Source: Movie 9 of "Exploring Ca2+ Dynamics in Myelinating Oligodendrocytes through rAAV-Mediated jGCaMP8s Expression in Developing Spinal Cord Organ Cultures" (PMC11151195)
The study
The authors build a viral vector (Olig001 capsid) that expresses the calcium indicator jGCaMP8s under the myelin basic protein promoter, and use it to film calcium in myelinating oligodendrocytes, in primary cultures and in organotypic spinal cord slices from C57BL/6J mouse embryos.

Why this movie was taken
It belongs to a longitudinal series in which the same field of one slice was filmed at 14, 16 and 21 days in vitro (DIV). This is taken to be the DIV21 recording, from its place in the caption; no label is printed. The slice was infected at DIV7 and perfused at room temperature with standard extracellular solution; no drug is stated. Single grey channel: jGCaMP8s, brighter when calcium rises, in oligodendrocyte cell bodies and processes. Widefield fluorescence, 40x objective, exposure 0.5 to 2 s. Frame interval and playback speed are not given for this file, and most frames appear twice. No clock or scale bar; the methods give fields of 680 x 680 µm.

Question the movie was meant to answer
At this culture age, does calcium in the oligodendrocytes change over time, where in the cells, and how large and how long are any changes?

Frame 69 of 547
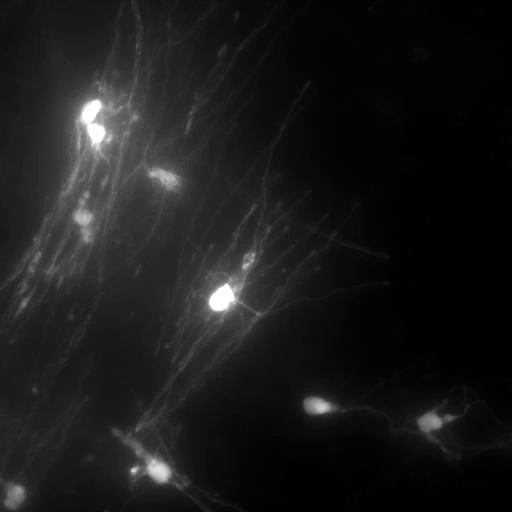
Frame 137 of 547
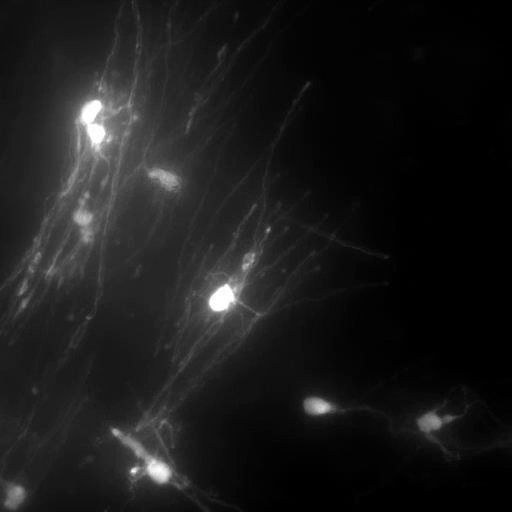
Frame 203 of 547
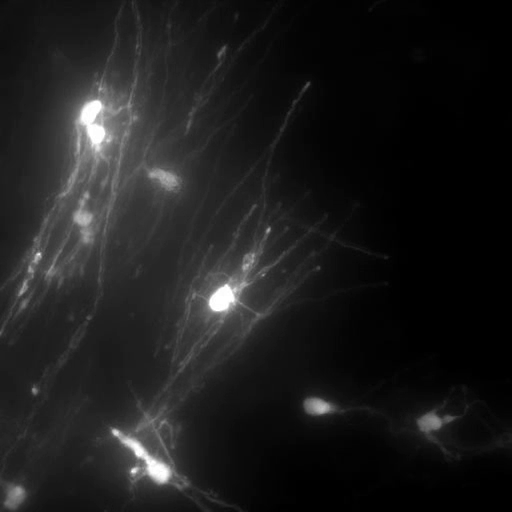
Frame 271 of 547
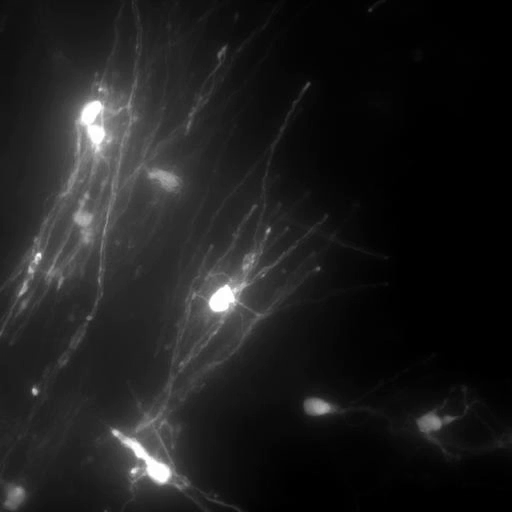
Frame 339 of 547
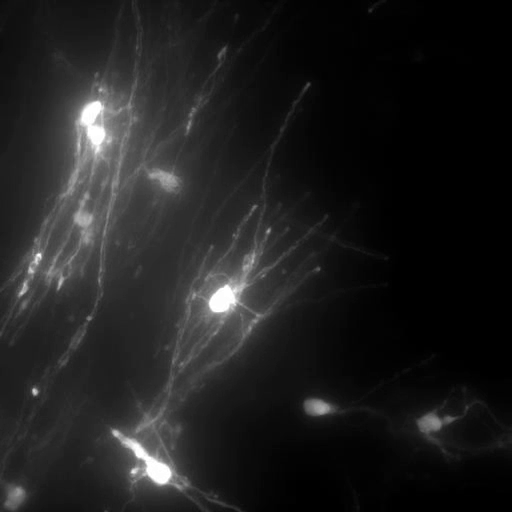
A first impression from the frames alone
Slow calcium rise seems to start in outlying compartments, reach the soma later, and recover first in the process. Seen: the side swelling brightens by about frame 62, then the blunt tip by frame 137, then the shaft and soma to near saturation by about frame 203. The process later dims at unchanged width, while the soma stays clipped. Known: oligodendrocyte calcium can enter through the membrane or leave internal stores, and local events need not involve the soma. Inference: entry or release begins in the periphery and fills the cell through a wide open process, and the process then clears calcium faster because it has more membrane per volume. A stressed or leaky cell is the main alternative. According to the earlier notes, a similarly shaped cell in this place also brightened in the DIV16 recording. If it is the same cell, it survived, which argues against a terminal overload. The apparent order could be biased because the soma starts bright and clips early.

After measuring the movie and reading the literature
One oligodendrocyte's slow, uneven calcium rise while filmed
In one myelin-forming cell, a side swelling and a thick process brighten earlier and, relative to their start, more strongly than the cell body, and they dim again while the cell body stays bright; what drives this was not tested.

First, what cannot be settled: the tests needed for a mechanism (raw unclipped data, a calcium-insensitive marker, store or entry block, light dose, death dye on this cell) are not available, and the finding rests on one cell in one slice.

In that cell the order the reader saw is largely present. The swelling, tip and shaft pass +2% at frames 47-49 and the unclipped soma at 54-55. They reach half-rise at 59, 129 and 164-166, whereas the soma, judged by its never-clipped halo, does so at about 267. They peak by 117-232, the halo at 431-457. At the end they keep 60-66% of their rise and the halo 92-96%. The distal shaft's width is unchanged as it dims. The lamp is not responsible: 4 of 4 unclipped other somata end dimmer. I had earlier concluded that the soma starts first; that came from a compression step at frames 41-46, and I withdraw it.

Several measurements go against a simple inward wave. The onset gap is only 6-8 frames, and percentage thresholds favour dim compartments over a bright soma. The soma rim starts as early as the shaft. Scaled to their rise by frame 200, the soma is at 48% at frame 130 and the shaft, which should carry the wave, at 27-36%. The tip's transient at frame 137 partly decays. So peripheral entry filling the cell, and one cell-wide rise with a slower soma, remain open. Faster clearance through high surface-to-volume ratio is disfavoured, because thinner fibres on the other side rise to the last frame.

At DIV16 a cell at the same site repeats the half-rise order: outer segments at 79-81, soma at 182. But the soma creeps up first (+3% at frame 26), and the segments' later dimming is slight once a rising background ROI is left out. At DIV14 the site is too faint. Identity across days is inferred from position.

Light or perfusion could trigger the rise, since it occurs in both usable recordings and the middle cell brightens too. Three other movies show few rising regions, so it is not general.

The paper does not report this. Figure 4K follows the middle cell, and the Methods pool cellular regions. The nearest result I opened is process-to-soma spread in astrocytes. What is left is a single sustained example in an oligodendrocyte: a lead of modest interest, cause and route untested.

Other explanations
1. Travelling peripheral source filling the soma through the stout process (the reader's mechanism), about 25%. For: 6-8 frame lead, half-rise and peak order, DIV16 half-rise order. Against: soma 0.48 versus shaft 0.27-0.36 at frame 130; tip transient decays; DIV16 soma creep at frame 26. Deciding tests not possible here: raw 16-bit data, store and entry block.
2. Same rise everywhere, slower in the soma because of volume, buffering or indicator ceiling, about 40%; not separable from 1. For: near-common onset.
3. Light or perfusion stress as the trigger, about 35%; compatible with 1 and 2. For: rises in both usable recordings; middle cell also brightens at DIV21 (+41%), upper-left soma at DIV16 (137 to 222). Against: 4 of 4 unclipped other somata fade; bright blocks rising over 15% are 13 of 1780, 122 of 2426, 28 of 2180 in three other movies. No light-dose test.
4. Terminal overload or leak, about 10%. Against, only if the same cell: present at DIV21 after DIV16. The process declines, but the soma does not recover in view. PI image of this cell not available.
5. Faster clearance by surface-to-volume ratio. Against: thinner SE fibres rise to the last frame.
6. Drift, focus, codec, about 5%: small late drift; codec step at 41-46 shifted my first onset only.

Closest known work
Nearest opened: PMC11089000 (passages): in astrocytes in vivo calcium passes from distal processes to soma over seconds, and some distal events fail to reach it. Same: process before soma. Differs: cell type, seconds, 82 astrocytes in one analysis, delay maps. What is left: an oligodendrocyte, a rise lasting most of a recording, one cell.
PMC10767123 (passages): oligodendrocyte calcium measured in processes; soma events relatively rare. Differs: no sustained rise.
PMC11567556 (passages): imaging-light toxicity in organoids; only its reference titles concern light-evoked calcium.
PMC11151195 (source, in part): waves pooled across regions.
Baraban 2018, Krasnow 2018, Battefeld 2019: cited in a check, not found by search (35, 39), not opened; a closer precedent may be there.

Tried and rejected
My draft's soma onset at frame 44 and 'soma leads', withdrawn: codec step. DIV16 early dimming, weakened: background ROI rose. Half-rise from clipped soma ROIs, rejected for the halo. Lamp or gain. First DIV16 soma ROI misplaced (redone 17, 40). Control ROIs misplaced in 13 and 17; redone in 30, which crashed on its last ROI; rest run in 34. Exact frame duplication: almost none at the threshold; a check finds 70 pairs under 0.05. Middle-cell compartment order and blebbing not measured. Time scale: Fig 4K traces span about 700 s, perhaps 1.3 s per frame (inference).

